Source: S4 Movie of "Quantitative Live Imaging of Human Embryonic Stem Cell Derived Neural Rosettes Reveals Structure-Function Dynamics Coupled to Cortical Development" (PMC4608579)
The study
The authors grow neural rosettes, multicellular structures of neural stem cells arranged around a lumen, from human embryonic stem cells (H9 line), film them live, and measure the direction and speed of motion inside them. In the developing cortex, nuclei of such cells move between the apical (here the rosette centre) and basal (outer) sides; this is called interkinetic nuclear migration.

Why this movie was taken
It is part of a drug test. Early-stage rosettes (early radial glial, about day 14 of culture) were given Cytochalasin-B (0.5 μg/ml), which depolymerizes actin, and filmed immediately afterwards; untreated and Blebbistatin-treated rosettes are in other movies. The movie plays two time-lapses of the matched field one after the other: first green HES5::eGFP, a cytoplasmic reporter of Notch-active cells that marks neural stem cells, then phase contrast in grey. Widefield microscope, one image every 5 min for 250 min in each channel; the file holds more frames than that, so playback frames are not 5 min apart. The caption gives a 50 μm scale bar, not visible in the frames checked.

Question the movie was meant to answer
How do cells in the rosettes move, in direction and speed, when actin is disrupted?

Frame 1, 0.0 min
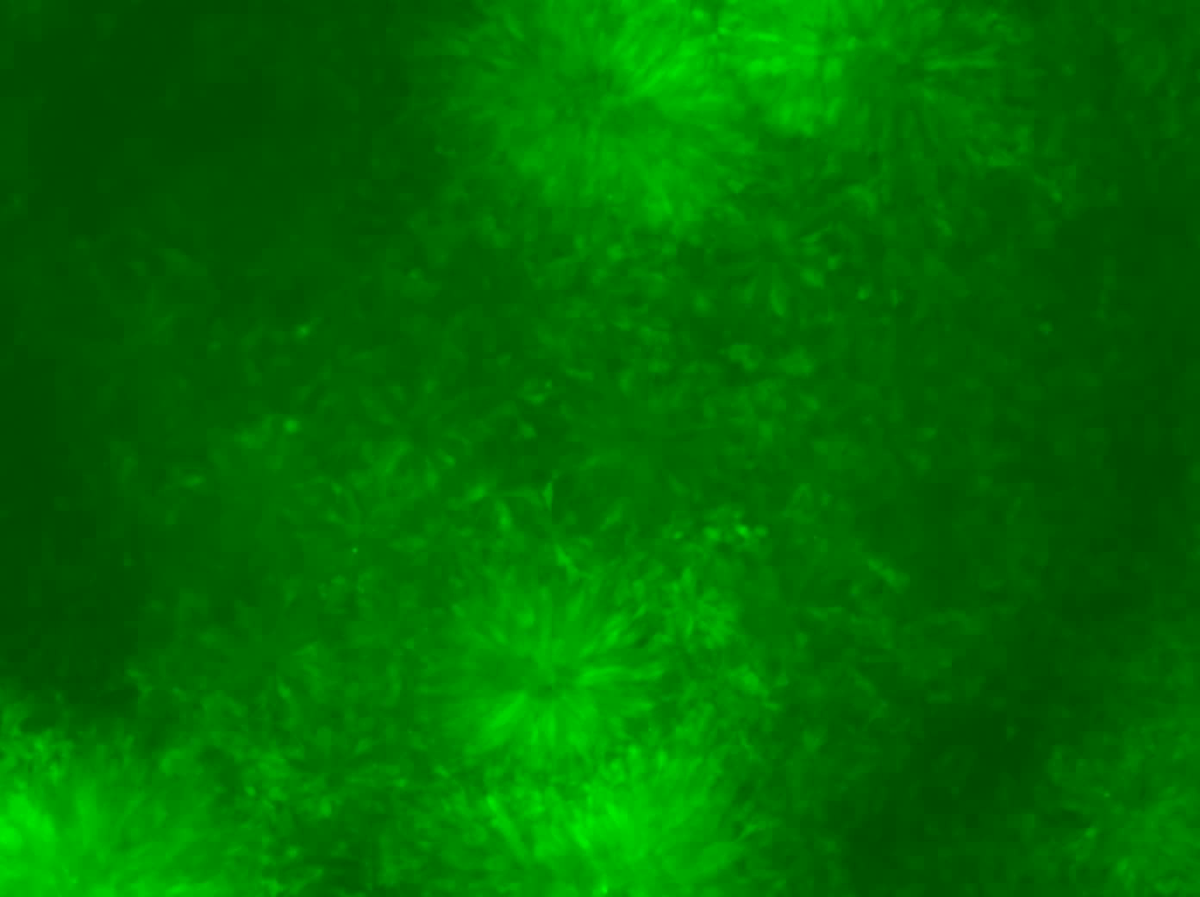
Neural stem cells have organised into rosettes, each a small cultured counterpart of the embryonic neuroepithelium, with apical ends gathered around a central lumen and basal processes pointing outward. In neuroepithelia generally, cadherin junctions tied to an actin belt hold the apical ends together. Nuclei move toward the lumen in G2, divide there and return basally, driven by a mix of microtubule motors, actomyosin and crowding by neighbours that varies between tissues. Cytochalasin-B caps growing filament ends, so it could weaken both the apical belt and the actin-dependent share of this movement; the film asks how direction and speed then change.

At this first time point the architecture is still intact. HES5::eGFP fills slender cells that converge like spokes on a small dim centre, probably the apical lumen, in the rosette of the close-up, and similar radial arrays surround it. Strong reporter signal in these arrays says their cells are Notch-active, although stacked cells also add brightness in widefield. Between rosettes, the reporter is weaker and patchier, in short cells with no shared orientation, perhaps less Notch-active cells or progenitors outside the rosettes. Because eGFP is cytoplasmic, we will follow cell bodies rather than nuclei directly, and one frame shows no motion yet.

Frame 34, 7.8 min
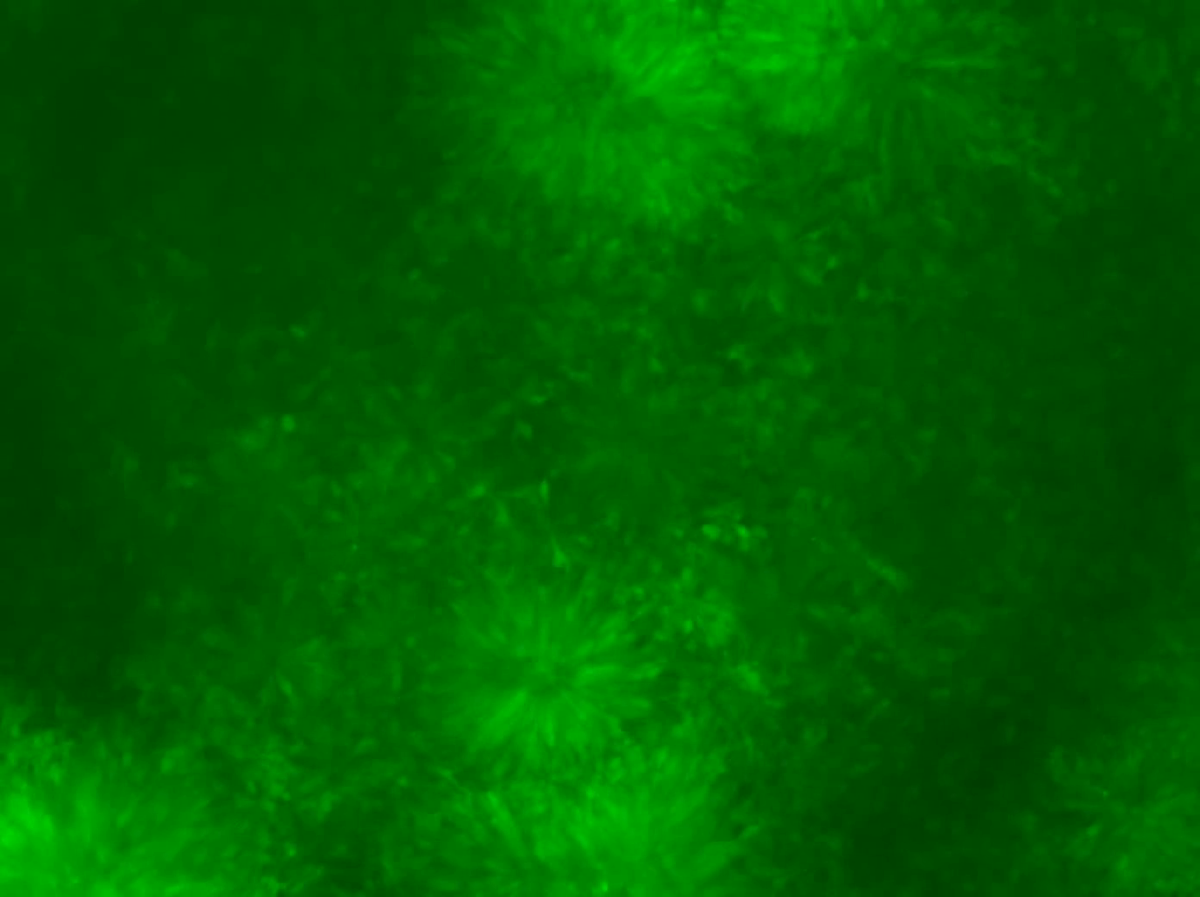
The rosettes hold their architecture through these first minutes in Cytochalasin-B, but cells in the outer half of the close-up rosette already begin to draw toward its centre. The view refreshes only every 2.6 min of label time; at one camera image per 5 min, this stretch covers about 15 real minutes. In that time the outer cells shift inward by only 1-2% of the rosette radius, near the limit of what can be measured, while the same slender cells still converge on the small dim centre. Apical attachments have therefore not visibly failed. Weaker actin-based grip at the rosette's edge, or contraction still running at the apex, could each give such a pull. Just outside, a cell sends a thin process across to its neighbour, so cells there are still linked. The interval is too short to judge interkinetic movement, typically well under a micrometre per minute elsewhere.

HES5::eGFP dims across rosettes and surroundings together, in one step exactly when a new camera image arrives. Notch shutdown would not do this, because eGFP already made persists for hours; a change in illumination or exposure is more likely.

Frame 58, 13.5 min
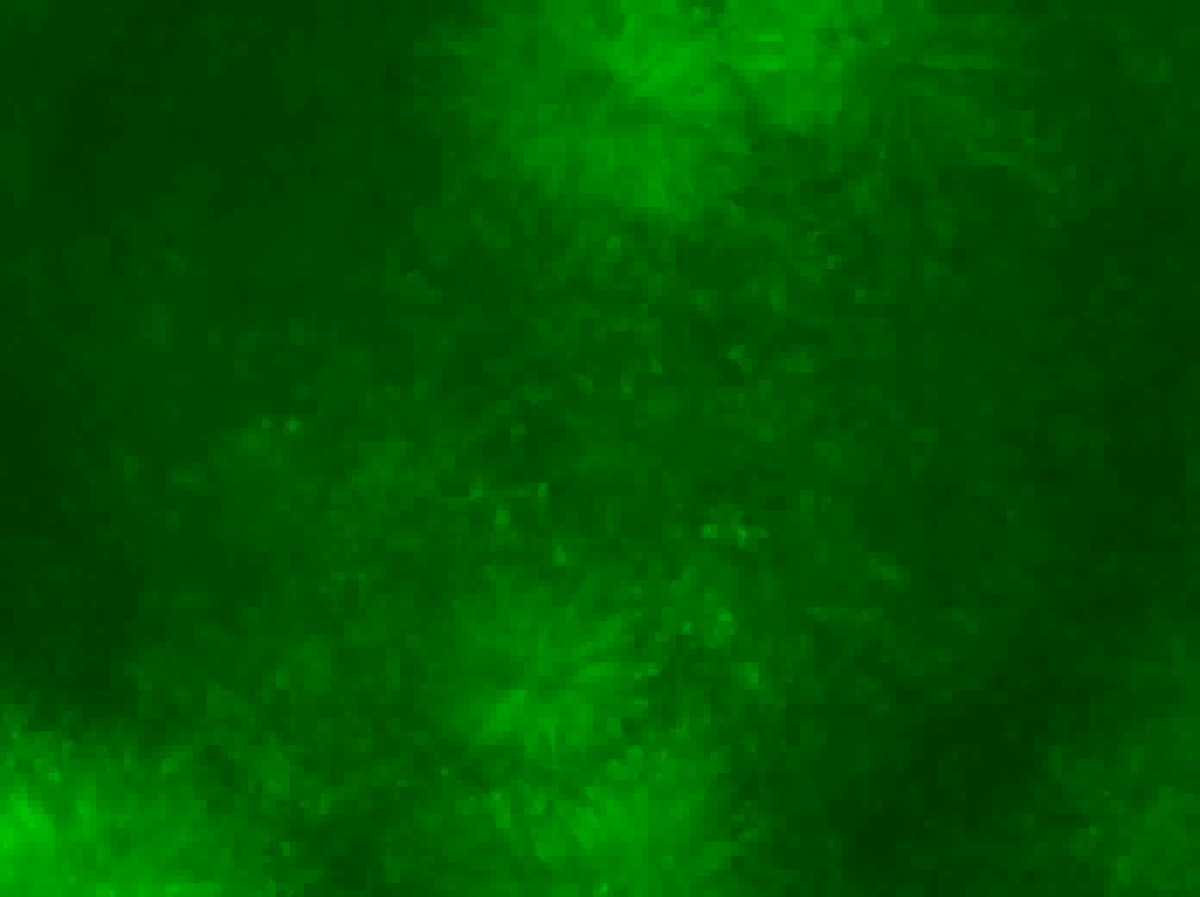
The rosettes stay organised about 25 real minutes into Cytochalasin-B, while the outer cells of the close-up rosette continue to creep inward, by about 2% of its radius so far. Its neural stem cells keep their slender radial shape around the same small centre, and the cell just outside still reaches its neighbour by a thin process. The apical ends therefore still seem to be held together, either because enough actin survives at the junctions or because cadherin contacts and microtubules carry the load for now. An inward creep with the apex intact suggests that the rosette is tightening or losing outward grip, not falling apart. With one camera image every 5 min, this stretch adds only two new views, too few to judge single cells.

The dimming at 13.5 min hits all cells at once as another camera image arrives, so it is again an illumination or exposure change, not Notch loss. The blur that comes with it is compression of the incoming image; no cell is displaced, so it is not collapse of the rosettes.

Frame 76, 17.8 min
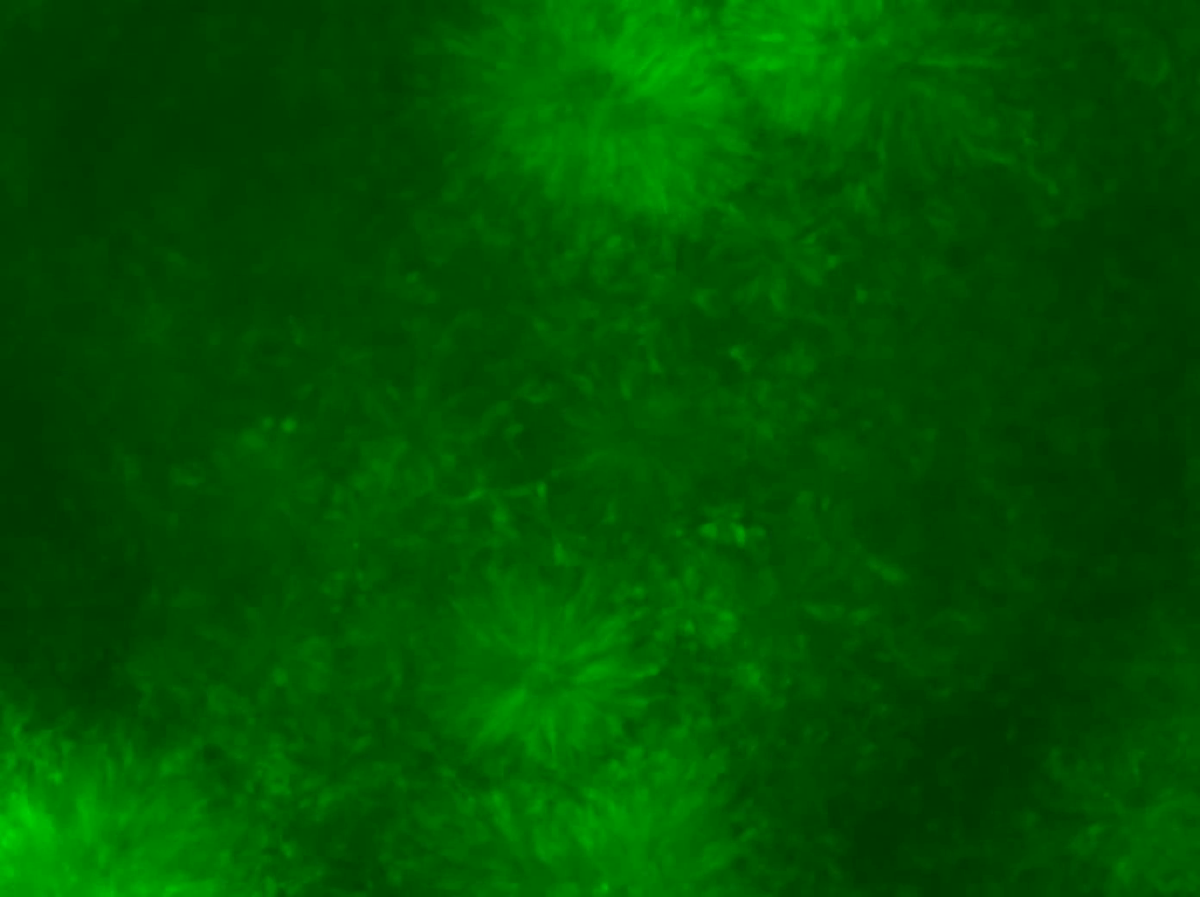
The close-up rosette begins to separate from the neighbour it adjoins, about 30 real minutes into Cytochalasin-B. Along their shared border the HES5::eGFP signal thins into dark gaps relative to the rosette centres, while the outer cells have drawn inward by about 2%. Cells bridging the border may be withdrawing, or the rosettes compacting as actin grip weakens; a loss of apical attachment would instead widen the centre, and it does not. Spokes still converge on the same small centre, and the cell just outside keeps its thin process, though it is becoming faint. The dose, about 1 µM, is modest: cytochalasin B is often used several-fold higher to block cytokinesis, so partial or gradual weakening of actin seems more likely than abrupt collapse. Slow interkinetic movement could continue undetected over so few camera images.

HES5::eGFP regains its fine cellular detail by 14.2 min with every cell in place, so the blur was compression. The signal stays dimmer than before, as expected if the whole camera image received less light.

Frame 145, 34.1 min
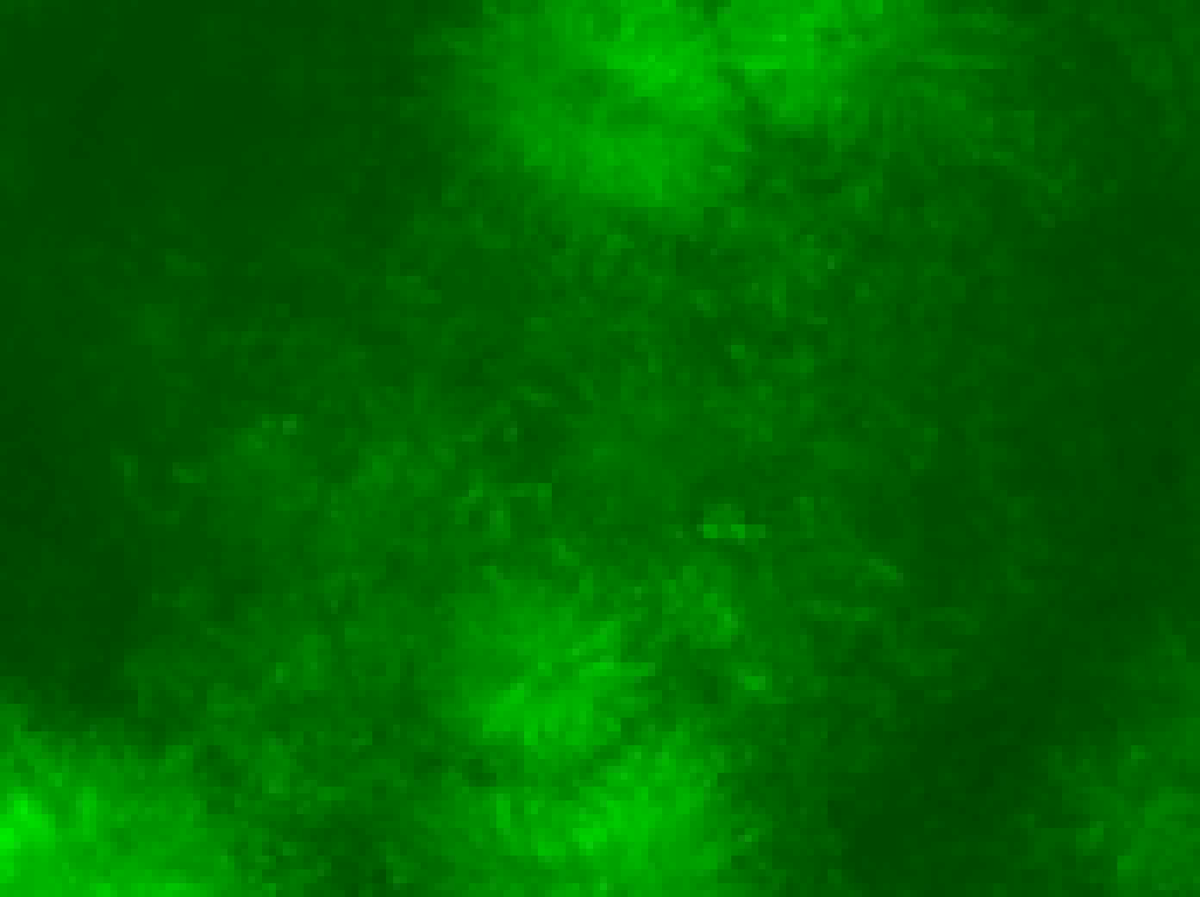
The first clear loss of a cell extension comes outside the close-up rosette, at about 35-40 real minutes in Cytochalasin-B. The thin process that linked the nearest outlying cell to its neighbour breaks into two stubs at 18.2 min and is no longer visible by about 21 min, while both cell bodies stay where they were. Loss of actin-based adhesion at the process could let it withdraw, although such processes also come and go in healthy cultures. Over the same stretch, to about 65 real minutes, the dark gaps between rosettes deepen and the outer rosette cells draw further inward, to about 3% of the radius. One bright HES5::eGFP spoke near the centre also shortens, its body shifting toward the apical meeting point. The rosette is therefore tightening, not losing its apex: spokes still converge on the same centre.

At 34.1 min compression blurs the cells, so the loss of spokes there is not disassembly. The reporter rises and falls in all cells together as new camera images arrive, too fast and synchronous for Notch-driven reporter turnover; illumination or exposure explains it.

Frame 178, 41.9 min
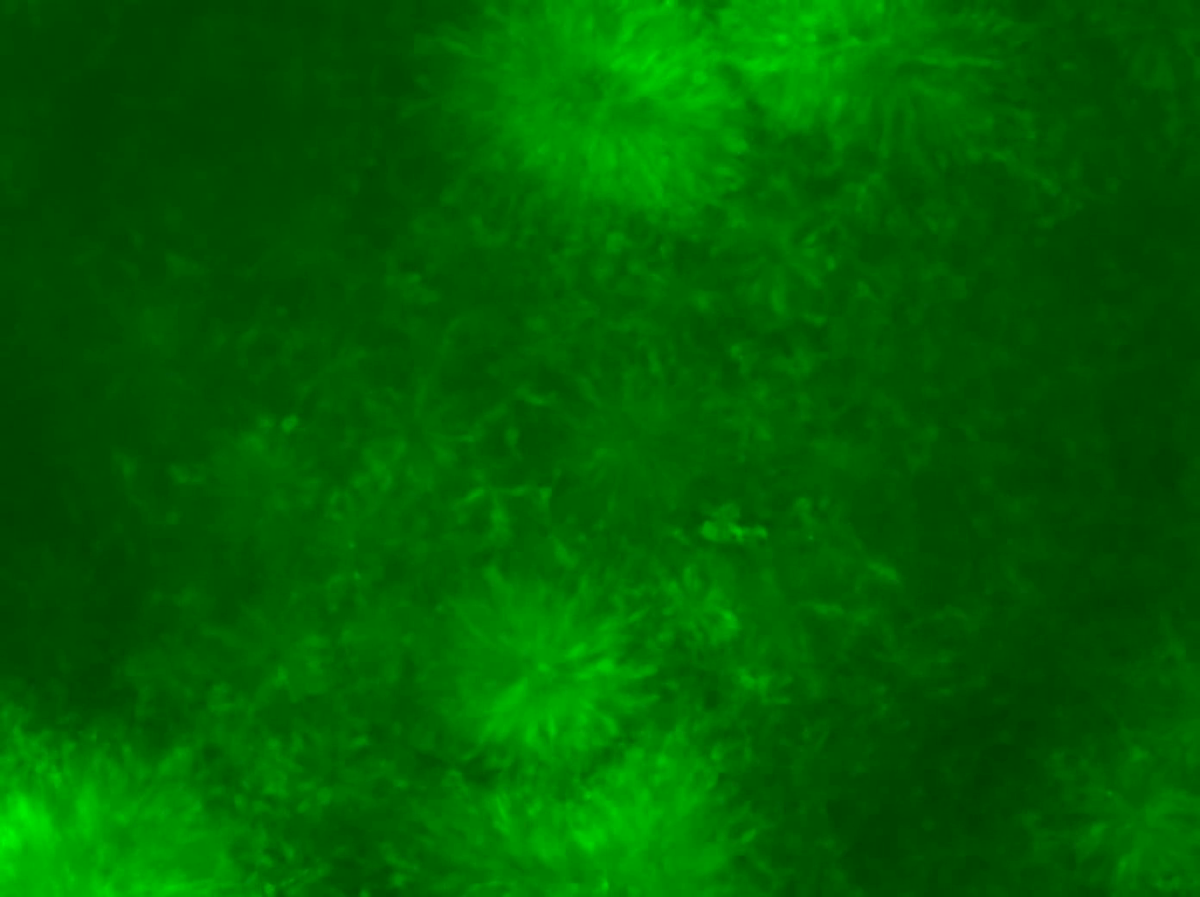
A bright spoke near the centre of the close-up rosette condenses into a compact cell body, about 80 real minutes into Cytochalasin-B. Since the start its HES5::eGFP peak has shifted toward the apical meeting point by about a tenth of the rosette radius, and by 41.9 min the long streak is a short oval. This is the direction expected of interkinetic movement before division, and human neuroepithelial cells also shorten their basal process as they round up apically (PMC5290330). A focus change could mimic it, but neighbouring spokes do not condense at the same time. Around the rosette, the dark gaps have levelled off and the outer cells continue to creep inward, so the whole structure has become slightly smaller and better separated.

The spokes now meet at a small bright point where the centre was dim at the start, so apical ends probably pack tightly there. The outlying cell that lost its process stays in place without rounding. Faint spokes also radiate within the weakly labelled area just beyond this rosette, so some cells there share an orientation, perhaps in a rosette with less reporter or one out of focus.

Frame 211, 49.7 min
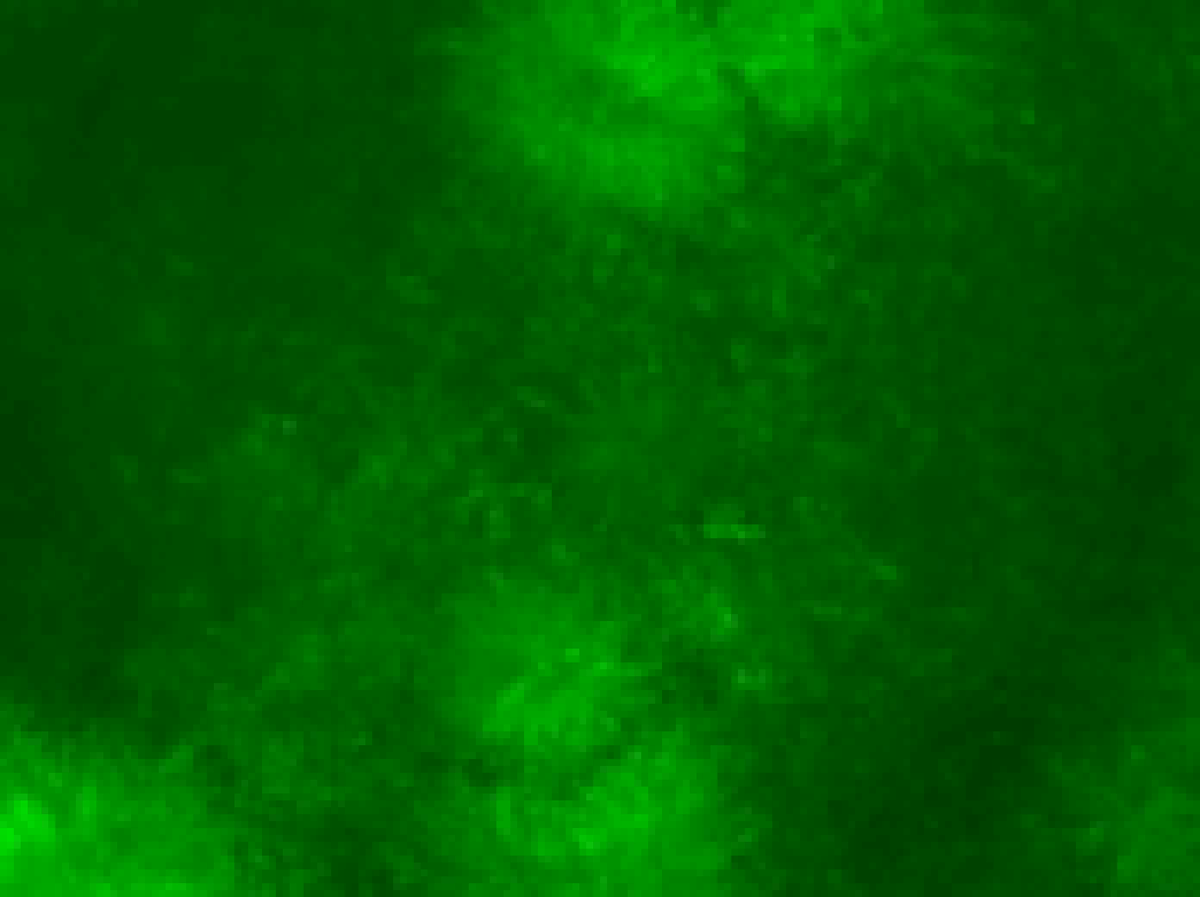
Compact cell bodies now sit beside the apical centre of the close-up rosette, about 95 real minutes into Cytochalasin-B. The nearer HES5::eGFP body has finished condensing from its spoke and holds its place, a second lies farther out, and a fainter third comes in between as its streak shortens toward the centre. Cells gathering apically before division would look like this. Cytochalasin-B could also shorten cells by weakening the cortex, but this happens in a few spokes while most keep their length and angles, which favours movement of individual cells. A cytoplasmic reporter cannot show whether the nucleus has arrived or chromosomes have condensed.

The outer cells of the rosette have crept inward by about 4-5% of its radius in all, and the gaps to neighbouring rosettes stay open. The outlying cell near its edge, which lost its process earlier, has not grown it back. The centre does not open, so apical adhesion is not failing across the rosette. The reporter again brightens and dims everywhere together, which is not Notch regulation, and compression limits the reading at 49.7 min.

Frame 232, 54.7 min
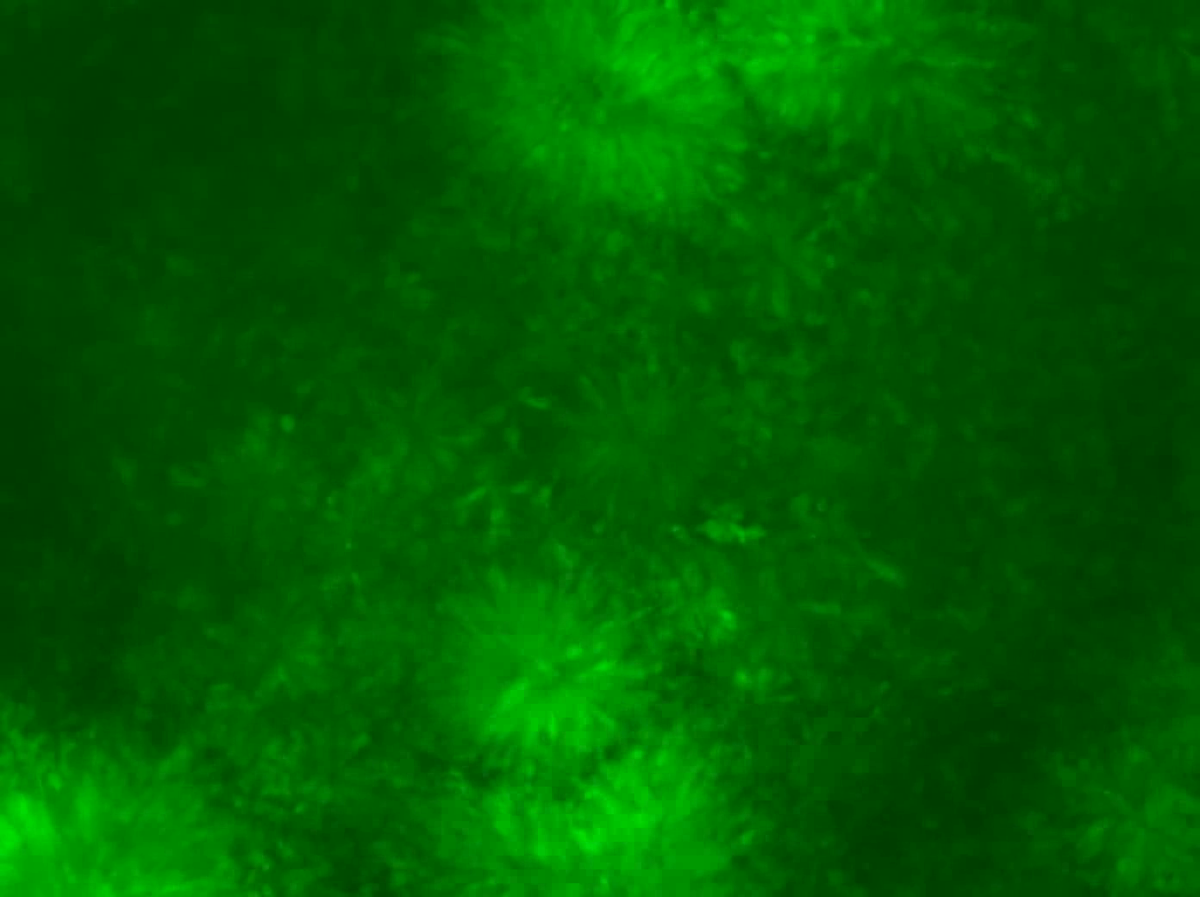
The cell bodies beside the centre of the close-up rosette hold still over these 10 real minutes, to about 105 min in Cytochalasin-B. The nearer and farther compact HES5::eGFP bodies keep their distances from the meeting point, and the third one between them becomes distinct at 54.7 min. Having arrived over the previous hour, they are now pausing. Pauses are common in interkinetic movement, and a cell rounded for mitosis would also stay put, so stillness over two camera intervals says nothing yet about the drug.

In the sharper view at 54.7 min, fine spokes again run outward on the side facing the brighter cells, so most cells there still reach toward the basal side and have not shortened as a group. Long cells elsewhere converge on the same point. The inward creep of the outer cells is easing, as if the rosette were settling into a slightly smaller shape. Enough adhesion and cytoskeletal support therefore remain to hold the apical-basal axis, while the outlying cell at the edge remains without its long process.

